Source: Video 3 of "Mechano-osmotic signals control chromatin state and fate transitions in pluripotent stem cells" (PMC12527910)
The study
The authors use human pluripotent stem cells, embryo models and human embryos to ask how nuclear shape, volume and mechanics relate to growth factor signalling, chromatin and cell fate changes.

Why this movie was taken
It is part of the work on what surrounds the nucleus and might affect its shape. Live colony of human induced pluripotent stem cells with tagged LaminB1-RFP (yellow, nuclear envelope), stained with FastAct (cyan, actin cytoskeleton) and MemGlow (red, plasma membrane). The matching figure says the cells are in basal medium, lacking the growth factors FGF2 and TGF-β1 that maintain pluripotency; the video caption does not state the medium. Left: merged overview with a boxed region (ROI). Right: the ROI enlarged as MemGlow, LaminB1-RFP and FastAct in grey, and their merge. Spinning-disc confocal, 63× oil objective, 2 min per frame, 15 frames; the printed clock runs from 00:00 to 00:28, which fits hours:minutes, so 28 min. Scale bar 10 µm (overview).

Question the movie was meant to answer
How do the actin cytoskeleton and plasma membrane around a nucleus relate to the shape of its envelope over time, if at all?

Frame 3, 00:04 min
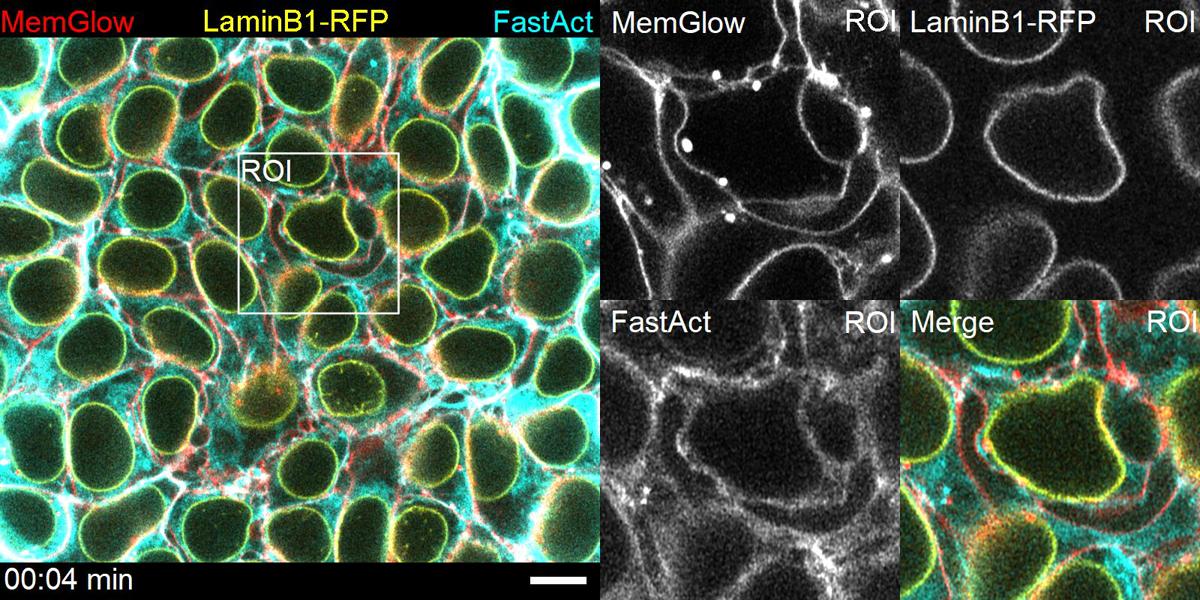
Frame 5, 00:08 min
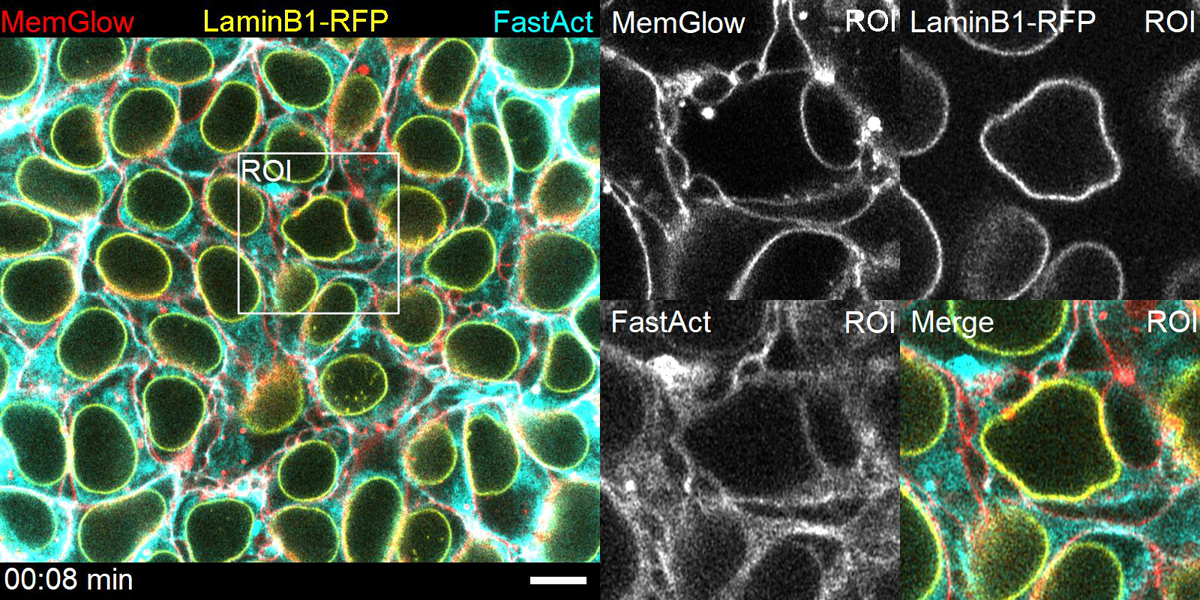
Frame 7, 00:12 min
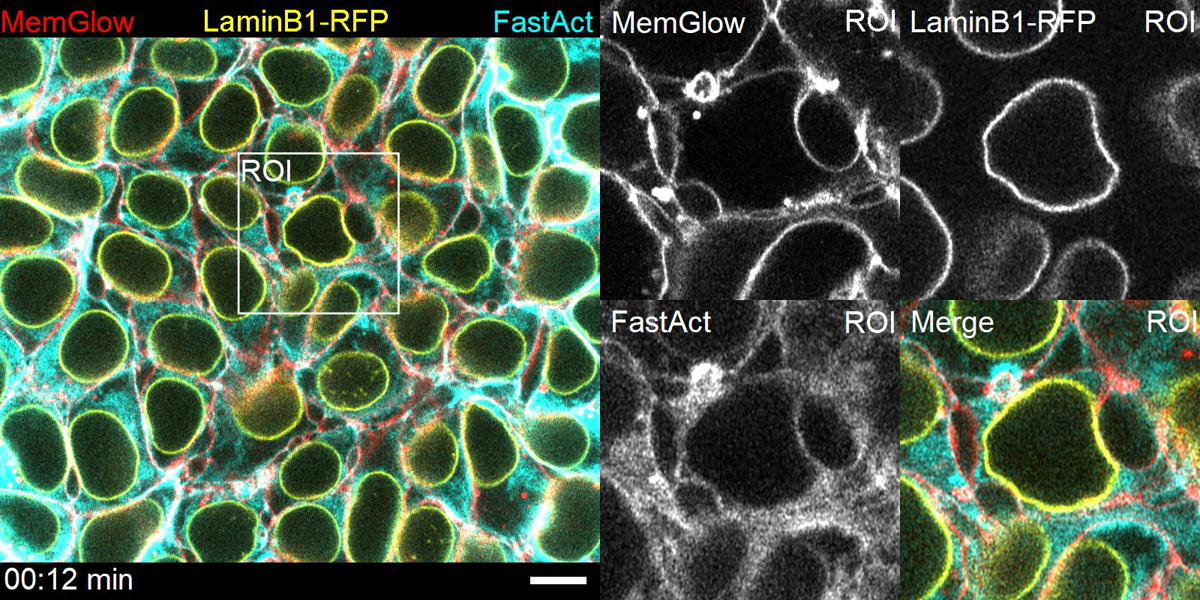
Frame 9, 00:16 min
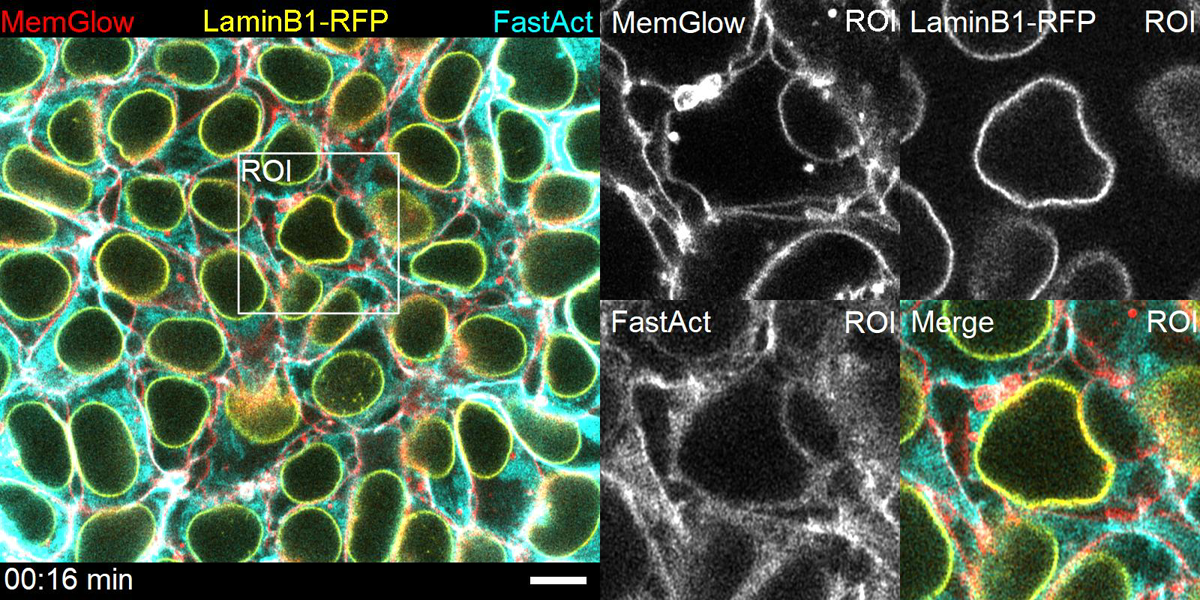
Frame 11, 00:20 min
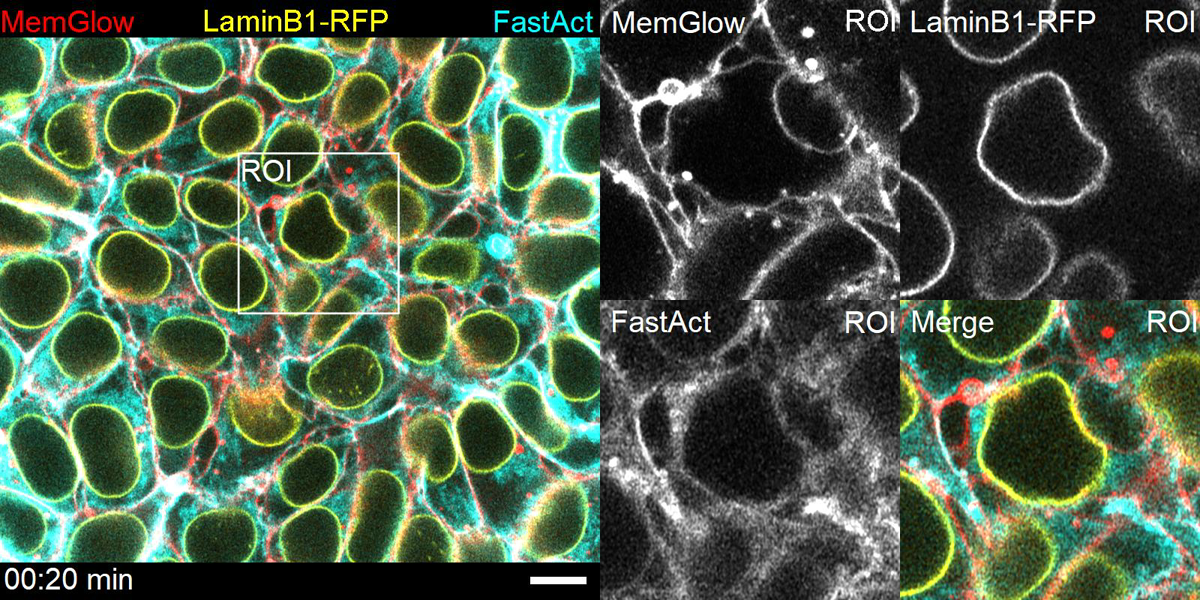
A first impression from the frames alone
A membrane compartment gains a FastAct-rich rim after it forms, then shrinks, as a retracting bleb would. Seen: a round outline at 00:08 to 00:10 is mainly MemGlow with little FastAct; at 00:12 it is a compact dark-centred ring strong in both markers; by 00:14 it is much reduced or gone. Established knowledge: a bleb first expands as membrane lacking cortex, then rebuilds cortical actin and retracts, whereas a forming macropinosome is usually actin-rich first. Inference: the order suits a bleb pushed into a neighbour or an intercellular space. The ring above the boxed nucleus follows a different order, with a FastAct patch before the ring, so two kinds of structure may coexist. If blebs are common, they offer a source of minute-scale dents in nuclei. The 2 min sampling and possible plane drift make the order tentative.

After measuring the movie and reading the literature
Actin gathers on a membrane pocket that shrinks
In one pocket of membrane between two nuclei in a human stem cell colony, actin built up on the free wall over about four minutes as the pocket shrank, and some minutes later a thick ball of actin briefly covered what remained; which cell made the actin is not settled.

What the movie cannot test comes first: there is no label for lumen content, owner cell or myosin, so the cause is inferred. The finding rests on one pocket in one movie.

That pocket lies between a small nucleus and the larger one to its right. From 00:08 to 00:12 its free wall keeps a steady MemGlow signal while FastAct there rises from 90/70 (two lobes) through 124 to 182 display units. Other membranes stay at 137-143 throughout. Its section shrinks between 00:10 and 00:14. The membrane-then-actin order is therefore real on that wall. It does not hold all round: the opposite wall, at a crowded contact, is actin-rich from 00:08. Of two other pockets measured over time, one had a rim from the first frame and a FastAct surge at 00:04; the other showed no gain.

The history is longer than first reported. A compartment with actin outside its wall was there at 00:00, and the site was tangled at 00:06. A small ring remains until 00:20, although its free-wall FastAct fades first. Then a saturated FastAct ball covers it and is gone by 00:24. The ball reaches about 0.9 µm beyond the membrane ring, with no further membrane signal there.

Whose actin is it? A neighbour's bleb should rebuild cortex inside its membrane. Actin lies outside at 00:00 and extends outside at 00:20, which favours the indented cell. But that is 2 of 8 frames. In the flagged frames the signals coincide, at 00:18 FastAct is higher inside, the ball also fills the ring, and a second pocket showed no outward actin in four frames. Control offsets occasionally reached 0.55 µm. I therefore put an inverse bleb or microlumen-like cavity at about 50%, a neighbour's bleb at 27%, internalisation at 13% and plane drift at 10%.

The paper names both intercellular cavities and blebs as sources of nuclear dents, and its line scans show actin at cavity walls and none at the bleb. These are snapshots, so the kind of object is in the source while the sequence is not in what I read. Retraction of inverse blebs by transient actomyosin is described in zebrafish vessels and modelled. What is left as new is one example beside a nucleus in a human pluripotent colony. Dextran, a mosaic actin label and 5-10 s imaging would decide it. The other two movies opened show lamin only.

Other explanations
1. Neighbour's bleb rebuilding cortex and retracting (first reader), about 27%. For: order on the free wall; FastAct inside at f10; the paper reports blebs denting nuclei. Against: slow (over ten minutes), outward FastAct at f1 and f11, right wall already actin-rich at f5. Repeated blebs sampled at 2 min could mimic slowness.
2. Pocket internalised (macropinosome, engulfed bleb or fragment) with an actin flash at f11-12, about 13%. For: small ring wrapped, then not distinguishable at f13. Against: closure not seen; ring stays by the contact; no content label.
3. Plane drift through a curved structure, about 10%. For: the small nucleus is defocused by f11 and its section shrinks. Against: rim FastAct rises f5-f7 at constant MemGlow while that envelope is sharp; other membranes and the control pocket are flat. Drift may contribute to the size change.
4. Bleaching, contrast change or duplicated frames: not supported.

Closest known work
Nearest opened: PMC7603353 (by keyword), Marcksl1 in zebrafish vessels. It says inverse blebs expand into the cytoplasm and are retracted by local, transient actomyosin around them, and shows that basal blebs begin with little actin and retract once actin envelops them (52/100 retract, 27/100 persist). Same order; differs in tissue, blood pressure as driver, and direct myosin evidence.
PMC9944300 (by keyword), inverse bleb model: membrane invaginates under pressure and a contractile actin shell forms. Same geometry as favoured here; a model for endothelium.
PMC4632591 (by keyword): ordinary blebs, cortex reforms inside, 1-2 min retraction. Same order, faster, opposite side.
PMC6414319 (by keyword): dynamic blebbing of dissociated human ES cells, with new cortex under the bleb.
PMC10656516 (abstract only): hydraulic microlumens at cell contacts.
From memory, not found in the open collection: inverse blebs in mouse blastocyst lumen formation and the original endothelial report; probably closer precedents.
Left as new: only the sequence in one pocket beside a nucleus in a human iPSC colony, with the late actin ball.

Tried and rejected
Free ellipse fits drifted onto the bright contact in f2, f5, f7, f8 and f10; those numbers were discarded for hand-seeded wall tracking. Deciding the side of the actin in f6-f9 failed: FastAct and membrane coincide. Automatic FastAct ball counts were dominated by cortical junctions and give no frequency. The profile of the ROI ring above the boxed nucleus was badly centred and not used, so the first reader's claim of a different order there is not tested. Pockets C, D and F were measured in 1-2 frames only and are not counted; of these, outward left-wall FastAct (+2.5 to +3 px) occurred in D14 and F14, not in C7 or D10. One script failed and was rerun. Not run: radial profile of the f1-2 ball, and a link between this pocket and the nuclear contour.

